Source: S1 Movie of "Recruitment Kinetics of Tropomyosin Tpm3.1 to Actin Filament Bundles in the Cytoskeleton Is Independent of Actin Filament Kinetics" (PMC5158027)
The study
The authors use fluorescence recovery after photobleaching (FRAP) in cultured mouse embryo fibroblasts (MEFs) and in salivary glands of live rats. They bleach a small zone of tagged Tpm3.1, a tropomyosin that associates with actin filaments, and follow the signal there, to ask how tropomyosin exchange relates to actin turnover.

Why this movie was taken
It comes from preliminary FRAP recordings used to judge how long a bleached zone can be followed. MEFs were transfected with EYFP-Tpm3.1 (shown in grey), which labels actin filament bundles, the stress fibers. No drug treatment is mentioned. Single panel; the red circle marks the region bleached at 6 s. One frame per second for about 5 min; the printed clock runs from 0 to 306 s. No scale bar; the methods give 300 nm per pixel for cultured-cell FRAP, but it is not certain that this applies here.

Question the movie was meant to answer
Over about 5 min, what happens to the fluorescence inside the circled region, and to the labelled structures in and around it?

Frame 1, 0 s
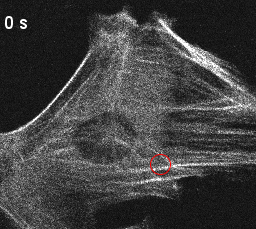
This is a well-spread fibroblast held under tension by stress fibers, which are bundles of actin filaments, crosslinkers and non-muscle myosin II, usually anchored at focal adhesions. Tpm3.1 is a coiled-coil dimer that joins end to end into a cable along each actin filament. Other work shows that it promotes myosin II engagement and stabilises filaments. EYFP-Tpm3.1 therefore reports where tropomyosin sits, not actin or myosin directly.

At 0 s the cell is unbleached and its bundles are intact. Tpm3.1 is concentrated in thick bundles along the smooth, inward-curving free edges, a shape expected when contractile bundles span anchored corners, and in roughly parallel fibers running away from the nuclear region. The haze between them probably combines unbound Tpm3.1 with fine, unresolved filaments. The dim oval is probably the nucleus, which largely excludes the protein, with a few fibers apparently crossing over or under it. Ragged margins at one end suggest protrusive, less bundled cortex.

The circle lies on a stress fiber beside the nucleus. Bleaching it at 6 s will destroy fluorescence there, ideally leaving the bundle in place. Any return must then come from unbleached Tpm3.1 binding from the cytosol, or from labelled filaments growing or sliding in; recovery alone cannot separate these routes.

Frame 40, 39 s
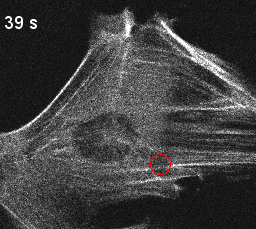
Bleaching at 6 s removes most Tpm3.1 fluorescence from one segment of the stress fiber, leaving about a third of the signal in the circle, and by 39 s the cell has already regained over a third of what was lost. Recovery is steepest in the first seconds, which suits unbound Tpm3.1 diffusing back in, and then slows, which suits exchange at binding sites, including fine unresolved filaments. The bound line lags behind: only a dim trace crosses the circle, with about two-fifths of its original contrast over the haze, and part of that was never bleached. The fiber still ends abruptly at both sides of the circle, in line and without visible recoil. The bundle was therefore probably bleached rather than cut, and still carries tension. The gap has not shifted along the fiber, which argues against substantial sliding so far.

Meanwhile, the ragged protrusion draws in on the side facing the notch, and Tpm3.1 brightens there progressively into a thick band. Contraction may be gathering filaments into a bundle, but a folded ruffle stacking more cytoplasm would look similar.

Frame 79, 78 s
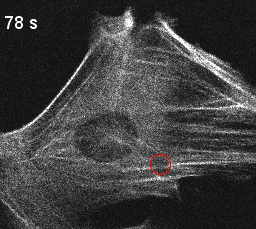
The circled stress fiber has passed through its fastest recovery and is levelling off: by 78 s about half of the lost fluorescence in the circle is back, most of it within the first 40 s. The segment still looks like a gap between two brighter ends, but over several seconds a dim, continuous line crosses it in register with both. That line rises along the whole segment at once rather than creeping in from the ends, so Tpm3.1 probably binds from the cytosol. Unbound Tpm3.1 normally diffuses across a spot this size within seconds, so supply is unlikely to limit the rest. More probably, one pool exchanges within tens of seconds, while other dimers stay on their filaments, held by end-to-end contacts and cooperative binding.

The cell margins remodel meanwhile. The far protrusion keeps drawing in: its outer edge becomes concave and the Tpm3.1-rich band shortens into a compact patch, which fits contraction or a folding ruffle equally well. The ragged edge beside the circled fiber loses its small projections and tightens into a sharp corner, probably as weakly attached cortex retracts between adhesions. At the corner opposite the far protrusion, the edge bundle is steadily retreating inward, so tension is already pulling that margin in.

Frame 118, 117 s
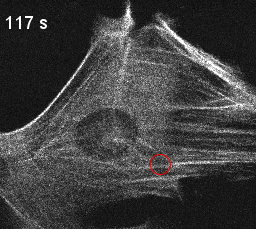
The stress fiber has stopped regaining Tpm3.1 at a measurable overall rate: fluorescence in the circle at 117 s is about what it was at 70 to 80 s, with roughly half of the loss restored. A dim line crosses the segment, with a little under half of its original contrast over the haze. The fiber beyond it still begins sharply near the border away from the nucleus. This levelling-off suggests a second pool of Tpm3.1 that exchanges much more slowly, though drift of the fiber within the fixed circle could mask a slow gain. On the nuclear side, the fiber itself has dimmed noticeably since 78 s, so the gap blends in better there without real recovery. The nucleus shifts toward the far protrusion and becomes rounder over the same interval, and the circled fiber starts to drift sideways in that direction. A change in height or shape beside the nucleus could therefore explain the dimming as well as Tpm3.1 loss.

The far protrusion changes most: from about 98 s its Tpm3.1-rich patch draws out into a narrow spike. Probably the cortex is collapsing around a persistent attachment, leaving a retraction fiber, though active outgrowth is possible. The smooth concave edge bundle barely moves, while the edge bundle at the opposite corner keeps retreating inward, so anchorage differs between margins.

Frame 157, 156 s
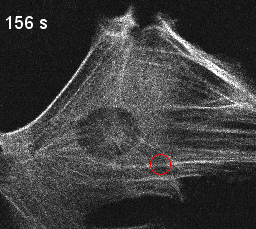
The circled stress fiber stays on its recovery plateau: at 156 s, fluorescence in the circle is no higher than at 78 s, although the dim line now stands out a little better from the haze. Replacing the remaining dark Tpm3.1 is therefore far slower than the early phase. The bright fiber still starts near the border away from the nucleus. Farther out, however, the uneven Tpm3.1 pattern along that fiber appears to creep slowly toward the nucleus, so the filaments may not be stationary. Other work on stress-fiber actin finds that bulk transport can rival unbinding over many minutes [PMC9639824]. On the nuclear side a faint line can still be followed up to the circle, so that stretch has not disassembled completely.

The spike on the far protrusion bends and shortens, mostly by about 136 s, and ends as a short wedge on a Tpm3.1-rich patch with a briefly brighter outer rim. This weakens my retraction-fiber reading: a firmly anchored tip should have stayed put. Its tip may have detached, or the spike may have been a ruffle edge folding back. The two long edge bundles beside the protrusion persist, but the corner opposite it continues to retract and the nucleus keeps shifting away from that corner. The remodeling is thus not confined to the protrusion.

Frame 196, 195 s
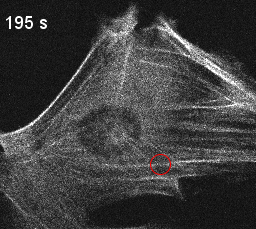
The circled stretch of stress fiber remains about half recovered 189 s after the bleach, essentially unchanged since about 70 s. A dim but continuous line crosses the circle in register with the nuclear-side fiber; its breaks in single frames come and go with noise. Its contrast over the haze is about half of the pre-bleach value, and the nuclear-side fiber has dimmed enough that the two now look more alike. A substantial minority of sites along the line have therefore probably exchanged dark dimers for labelled ones, while others keep theirs for minutes. The bright fiber away from the nucleus now begins just outside the border, having drawn back slightly rather than advanced. Labelled filaments are thus not visibly refilling the gap from that side, and binding out of the cytosol remains the likelier route.

The far protrusion has largely stopped retracting: its wedge stays in place and fills in more evenly with Tpm3.1, probably as cortex thickens or settles there. The streak toward the nucleus and the fine fibers running to the edge bundle persist. On the opposite side of the cell, a cell-free gap has opened since about 150 s near the end of the concave edge bundle, while the retreating corner bundle keeps moving inward. That side probably is releasing its grip as contraction pulls it toward the nucleus.

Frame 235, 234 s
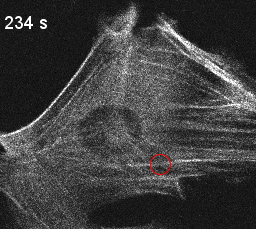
The stress fiber is still only partly refilled with labelled Tpm3.1 228 s after the bleach: the circle has regained about half of its loss, and the line inside it is dim but continuous, little changed since 195 s. The bright fiber away from the nucleus begins slightly farther outside the border than soon after the bleach. Inward growth or sliding from that end has therefore not filled the gap in nearly four minutes. Either the stretch next to the border has lost Tpm3.1, or the bleached mark has been carried a little outward with the shifting cell body; this movie cannot separate the two. On the nuclear side, the fiber keeps a steady, reduced brightness, with no new Tpm3.1 binding evident.

The streak from the far protrusion toward the nucleus keeps its contrast, so that radial bundle appears stable, and the wedge and long edge bundles hold their positions. Between about 205 and 220 s the side of the wedge facing the notch brightens briefly and then softens, probably another fold or a passing gathering of cortex. The retracting side is less stable: its edge bundle continues inward, and the nucleus continues to shift away from that corner. Anchorage is thus kept at some margins while it yields at another.

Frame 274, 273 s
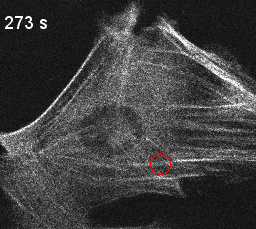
The stress fiber begins a slight further gain in Tpm3.1 signal, with the circle rising a little above the plateau it has held since about 70 s. The line through it is still dim and has about half of its original contrast over the haze. Slow exchange of the remaining dark dimers could produce this gain, but so could the fiber drifting sideways toward the middle of the circle. The bright fiber away from the nucleus still starts just outside the border, so the gain is not labelled fiber advancing from that side. Tpm3.1 thus seems to have both a readily exchanging and a long-lived fraction here; the image alone cannot show whether the underlying actin turns over.

The streak from the far protrusion toward the nucleus persists with steady contrast. Near the straight edge bundle, a short fine branch above a horizontal fiber has faded gradually, to little more than half of its contrast at about 195 s, but can still be traced. It may be losing Tpm3.1, merging with its neighbour or leaving focus. The main fiber and the long edge bundles persist, so the load-bearing network there appears stable, while the opposite corner continues to draw in.

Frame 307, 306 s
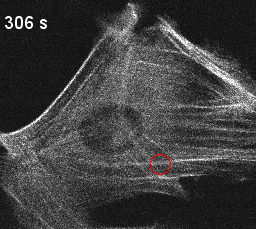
The stress fiber ends the recording with its bleached segment partly, not fully, refilled: about 60% of the lost fluorescence in the circle is back after 300 s, while the line itself has regained only a third to two-fifths. That dim, continuous line is now nearly as bright as the fiber on the nuclear side, because that stretch has dimmed, but it remains clearly dimmer than the fiber beyond the circle. How complete the recovery looks thus depends on the reference. Five minutes is too short for full recovery by the pre-bleach standard. The bright fiber away from the nucleus starts about a quarter of a circle diameter farther out than after the bleach. The simplest reading is that labelled Tpm3.1 bound from the cytosol, quickly to some sites and slowly or not at all to others, rather than entering with filaments from that side. Whether the actin beneath turns over faster would need labelled actin.

The far protrusion is still remodeling: by 300 s its wedge has a brighter, sharper rim facing the notch and a blunter tip, probably cortex folding or gathering filaments. The fine branch near the straight edge bundle stays dim but has not vanished. The long edge bundles beside the protrusion hold their positions, whereas the opposite corner has retracted by about three-quarters of a circle diameter since the start, so anchorage was lost selectively.

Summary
Stress fibers hold this fibroblast under tension, and Tpm3.1 lies along their actin filaments as cables of dimers joined end to end. Before the bleach at 6 s, the circled fiber carries a continuous Tpm3.1 line. Bleaching cuts the circle to about a third of its signal and leaves a gap between aligned ends with no visible recoil, so the bundle was probably not cut. Recovery is fast at first (half-time roughly 14 s), restores about half of the loss by 70 s, then stays nearly flat until about 220 s and creeps up late. A dim, continuous line reforms along the whole segment at once, with about half of its original contrast. The simplest explanation is that some Tpm3.1 exchanges within tens of seconds, while the rest stays bound for minutes.

Around this fiber, the far protrusion draws in and gathers Tpm3.1 by 78 s, forms a spike from about 98 s, and settles into a blunt wedge by 306 s. The two long edge bundles flanking it nearly hold position. The opposite corner retracts steadily from the start, and the nucleus and circled fiber shift away from it, toward the protrusion.

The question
Fluorescence in the circle drops to about 32% at the bleach, reaches about 65% by 60 to 80 s and about 73% at the end, relative to the rest of the cell. The line itself regains only a third to two-fifths of its lost brightness, but ends nearly as bright as the nuclear-side fiber, which has dimmed. The outer bright end recedes by about a quarter of a circle diameter, so growth or sliding from that side is not a visible source of recovery. Surrounding bundles mostly persist while margins remodel. The movie answers the question clearly for the overall time course. A final recovered fraction is uncertain because the neighbouring fiber dims and the fiber drifts sideways within the fixed circle. It cannot compare Tpm3.1 exchange with actin turnover.

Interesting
1. The retracting corner, the nucleus and the circled fiber shift toward the protrusion side while the long edge bundles nearly stay put (0 versus 306 s). The cell body may be pulled forward as one corner loses grip, with the nucleus coupled to fibers, for example through LINC complexes. The movement is certain, the coupling a guess. Track both after disrupting nesprin–SUN links, and image paxillin and membrane at the corner with and without blebbistatin.

2. Along the circled fiber beyond the bleach, the uneven Tpm3.1 pattern seems to creep toward the nucleus while the bleached border moves slightly the other way. Filament flow, local Tpm3.1 loss at the border or overlapping bundles could combine to do this. The border shift is fairly certain, the speed of the creep is not. Bleach a stripe pattern with labelled actin and Tpm3.1 together; transport matters in long stress-fiber FRAP [PMC9639824].

3. The far protrusion concentrates Tpm3.1 as it draws in (39 to 78 s) and later gains a bright rim (306 s). Retracting cortex may recruit Tpm3.1 and become contractile, or a fold may simply stack more cytoplasm. I am unsure which. Compare Tpm3.1 with a cytosolic volume marker and labelled myosin II, using z-stacks.

